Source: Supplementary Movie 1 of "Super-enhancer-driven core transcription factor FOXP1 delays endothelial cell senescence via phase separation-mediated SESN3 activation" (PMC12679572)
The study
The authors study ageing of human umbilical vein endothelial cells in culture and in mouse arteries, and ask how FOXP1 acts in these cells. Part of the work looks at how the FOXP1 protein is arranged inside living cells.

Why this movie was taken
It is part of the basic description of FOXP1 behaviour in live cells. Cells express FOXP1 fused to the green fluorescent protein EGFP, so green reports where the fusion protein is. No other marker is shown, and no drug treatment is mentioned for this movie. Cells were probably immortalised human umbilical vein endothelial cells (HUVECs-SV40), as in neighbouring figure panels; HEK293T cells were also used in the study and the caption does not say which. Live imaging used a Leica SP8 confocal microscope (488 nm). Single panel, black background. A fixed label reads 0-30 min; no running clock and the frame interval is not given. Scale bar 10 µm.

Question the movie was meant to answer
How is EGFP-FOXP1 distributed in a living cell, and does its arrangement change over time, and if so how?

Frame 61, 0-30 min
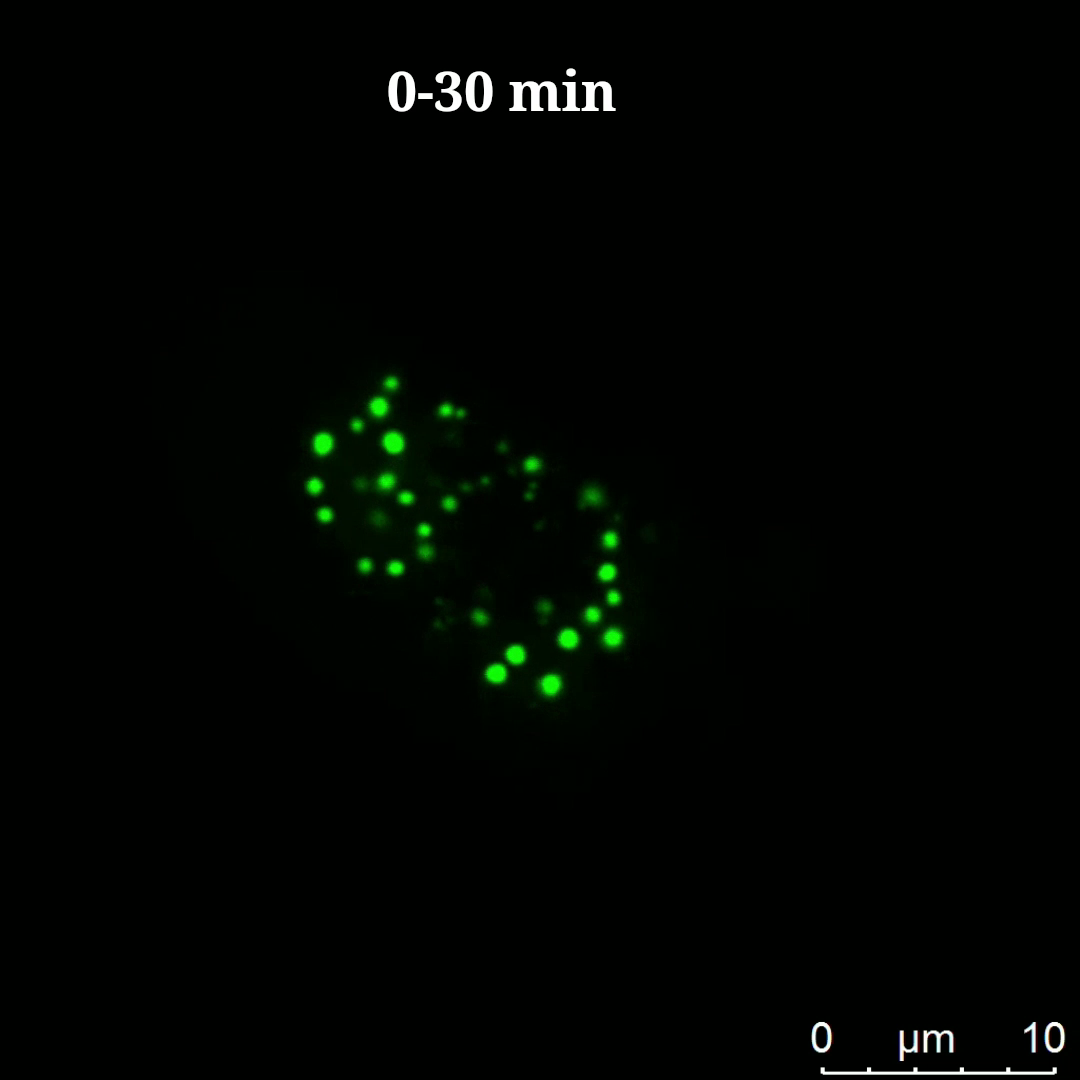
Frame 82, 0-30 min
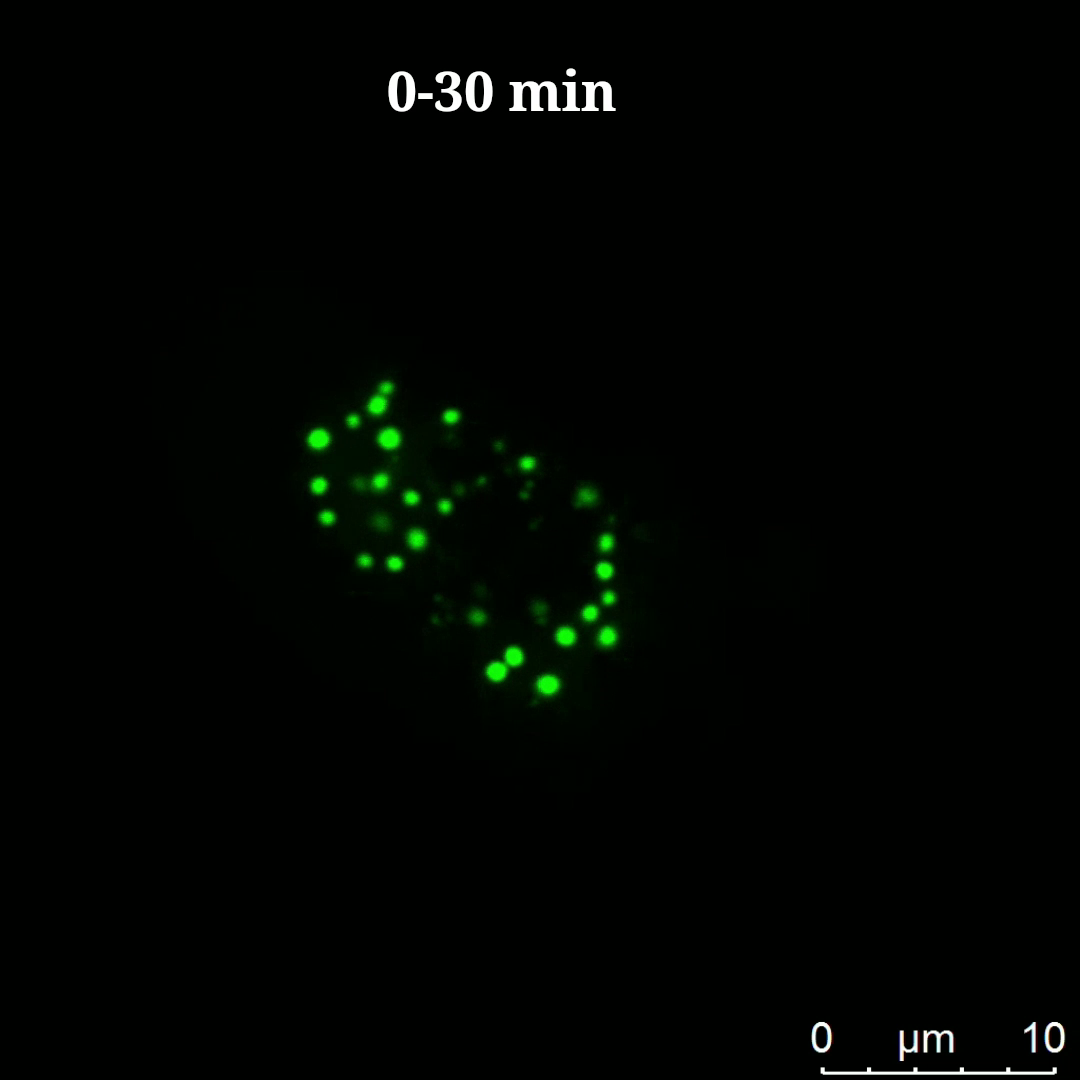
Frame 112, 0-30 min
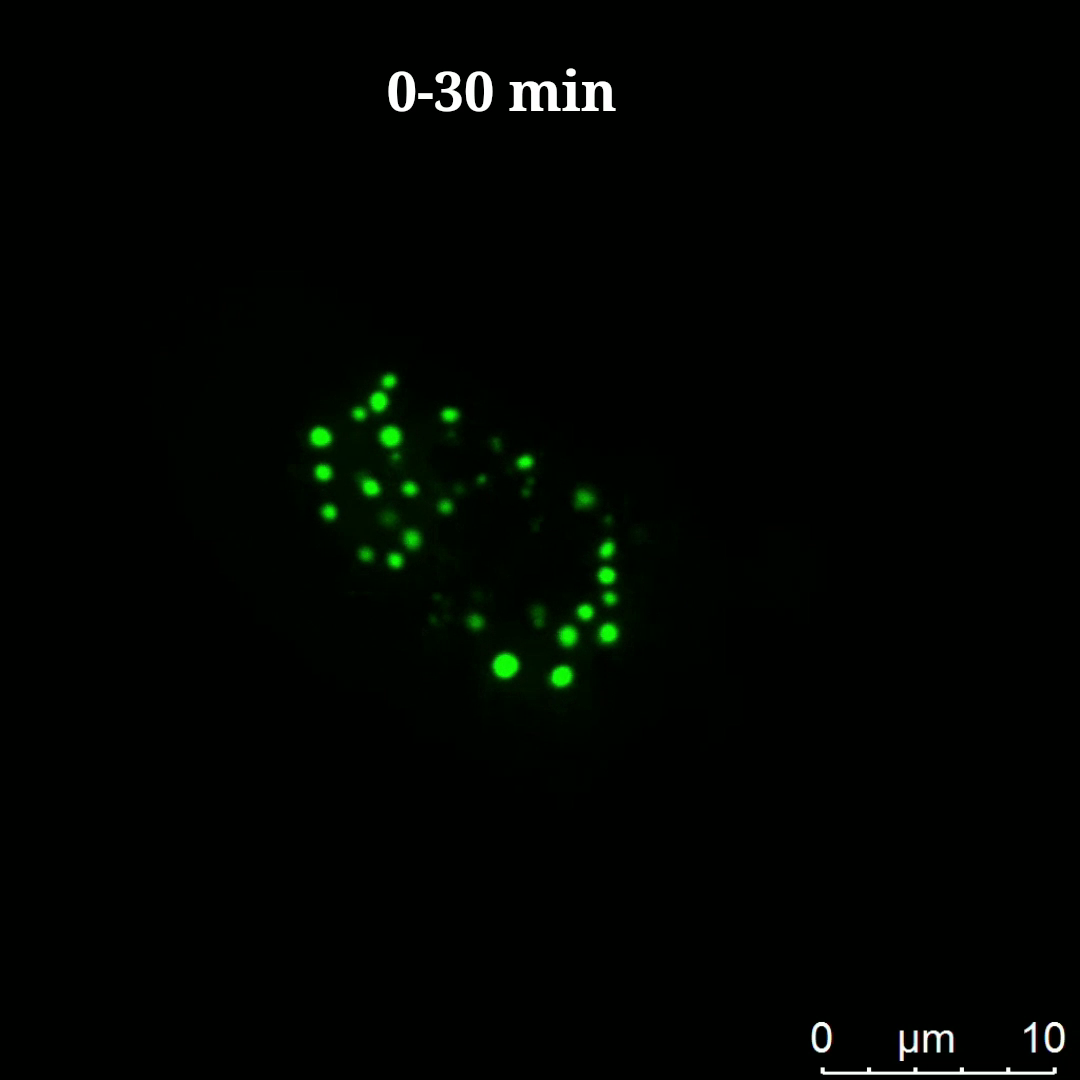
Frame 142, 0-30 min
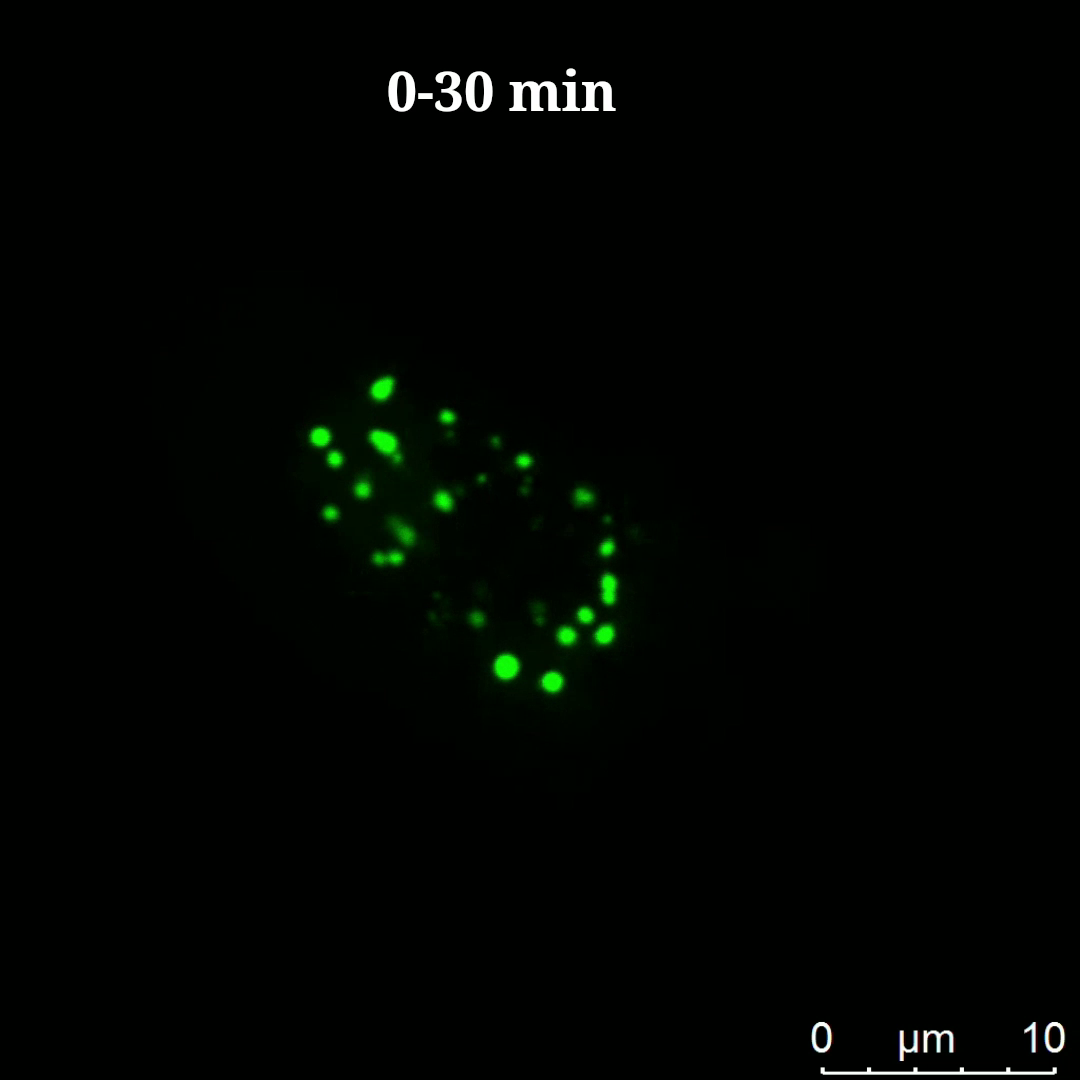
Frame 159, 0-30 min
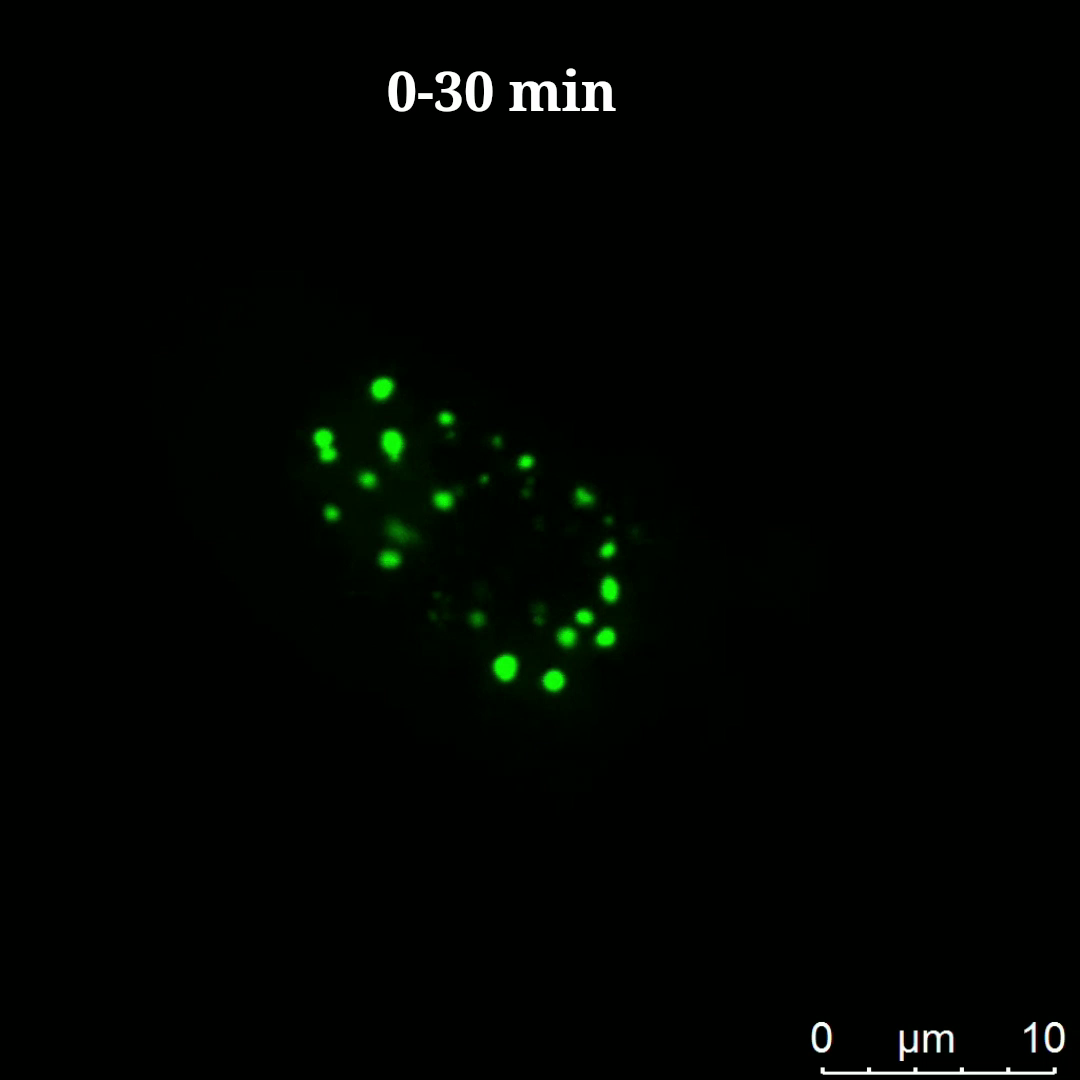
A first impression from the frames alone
Some small droplets stay oval for many minutes while a much larger product rounds up quickly. Seen: the body formed from a small droplet and its adjacent speck at the upper edge still looks oval over many later images, and the end droplet of the outer arc keeps an oblique elongation from about frame 73 to the end without an obvious merger. The largest fusion product becomes nearly round within about 4 min, if the images are evenly spaced. Established: for one simple liquid, relaxation time grows with size, so small droplets should round first. Inference: these droplets may be gel-like, pinned or stretched by chromatin or the nuclear edge, or be two unresolved bodies. Near-resolution sizes limit confidence.

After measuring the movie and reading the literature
Two small FOXP1 droplets stay slightly oval
In one living nucleus, 2 of 19 followed FOXP1 droplets, each about half a micrometre wide, stayed mildly oval for roughly 10 to 16 minutes, while one fusion product twice as wide became round in 4 to 6 minutes; why they stayed oval could not be tested.

The cause of the ovality is untested: the movie has one colour, one plane, and no marker for chromatin or the nuclear edge. One fit that might have separated one oval body from two blurred round ones was inconclusive.

What is seen is small in number: two droplets in one nucleus. The 160 frames hold 16 real images; Figure 5F shows the first six are 2 min apart. Droplet A, at the upper edge, was round until it absorbed a speck between images 7 and 8, with brightness before and after agreeing within about 11%. Its aspect ratio was then 1.16-1.32 for five images and faded to 1.13. Droplet B, at the top of the arc, went from about 1.1 to about 1.3 without a brightness jump and stayed there for nine images. Its long axis turned about 35 degrees, at each of three contour levels, while the whole pattern turned less than 3.

B is the most consistently elongated of 19 droplets followed in images 8-16. A is only fourth, behind B, a fusion product and a dimmer body. Other similar-sized droplets have a median of 1.10, although two further droplets also had oval runs of four or five images. Distortion shared by the field is weak until the last image, and B survives its subtraction; A's last image does not.

For comparison, one 1.1 um fusion went from 2.51 to 1.05 in three images, and two of two small fusions were round at the next image. A larger inner body stayed near 1.15 for several images, so slow rounding is not special to small droplets. The fair statement is that rounding varied between droplets in this nucleus, not that small ones are slower.

Gel-like material is compatible with partial FRAP recovery in the paper. A partly fused or tilted pair is also compatible: recombinant IDR1 droplets stay docked for minutes, and only similar-sized touching pairs lying in the plane are excluded by simulation. Some of B's change may be focus.

In the passages and figures read, the paper reports fusion, fission and exchange, not shape. The nearest opened work shows human nucleoli taking hours to round. What remains new is a two-droplet example with FOXP1, of which B, oval and turning without a visible merger, is the more interesting. The other movies cannot test it.

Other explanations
1. Two unresolved bodies (about 40%). For: two-spot separations of 216-316 nm fit; recombinant IDR1 droplets sit docked for minutes (Fig S9G). BIC: A, ellipse preferred by >2 in 5 of 9 images, two spots in 0; B, ellipse in 7 of 13, two spots in 2; not decisive because pixels are correlated. Against: simulated in-plane touching pairs of 400+300 and 350+350 nm give AR 1.9-2.2. But very unequal touching pairs gave 1.07-1.11 and an overlapping pair 1.36, so a partly fused, intermediate or tilted pair is allowed.
2. Focus change unmasking an older oval shape in B. For: B is blurred in images 1-3 and sharpens at 4; some anisotropy was already present. Against: AR is 1.12-1.19 in images 4-7, in focus, and rises later. May explain part.
3. Noise, scan distortion or PSF (about 7% for B, 15% for A). For: shared anisotropy is not zero late (0.11 in image 16), and two other bodies show runs of 4-5. Against: B survives subtraction, all thresholds, and its axis turns.
4. One simple uniform liquid: conflicts with A against 2 of 2 small fusions, unless A receives material out of plane or image spacing is uneven.

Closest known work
Nearest: PMC6879204 (opened, passages): human nucleoli coalesce over hours and are still rounding at 273 min, set by nucleoplasm viscosity. Same: slow rounding of a fused body in a nucleus. Left as new: only that 2 FOXP1 droplets in one nucleus stay oval while similar-sized ones round, and that one became oval and turned without an in-plane merger.
Others opened as passages: PMC7946874, DNA binding limits fusion of Hes.a repressor droplets, not shape; PMC10191439, stress granules have nonspherical base shapes, cytoplasmic; PMC8924231, simulated arrested coalescence gives aspherical condensates, with small droplets fusing faster; PMC8514506, fusion time proportional to radius for one material, viscoelasticity changes it; PMC8613291, PMC12254321, PMC11574006, chromatin hinders coalescence, affects size, deforms condensates; PMC13252117, FoxP1 puncta at nuclear periphery and condensates of a mutant, no droplet shape found.

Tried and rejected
Rejected: rigid nuclear rotation as cause of B's turn (2.8 degrees); in-plane merger as source of B (no brightness jump); shared distortion as sole cause for B; in-plane touching pair of similar sizes.
Inconclusive: one ellipse versus two spots. Movie 2 too small and noisy.
Results against my reading: A ranks 4th of 19 and was 3rd of 14 by Gaussian anisotropy, 89 against 127 for B and 124 for a dim body; (605,493) and (550,464) also have long oval runs; the right-inner body (about 900 nm) stayed at 1.09-1.20 after joining, so slow rounding is not confined to small droplets; shared anisotropy grows to 0.11 in image 16. Corrected from the first version: B's turn is about 35, not 40-45, degrees, and runs above two images are not unique to A and B.

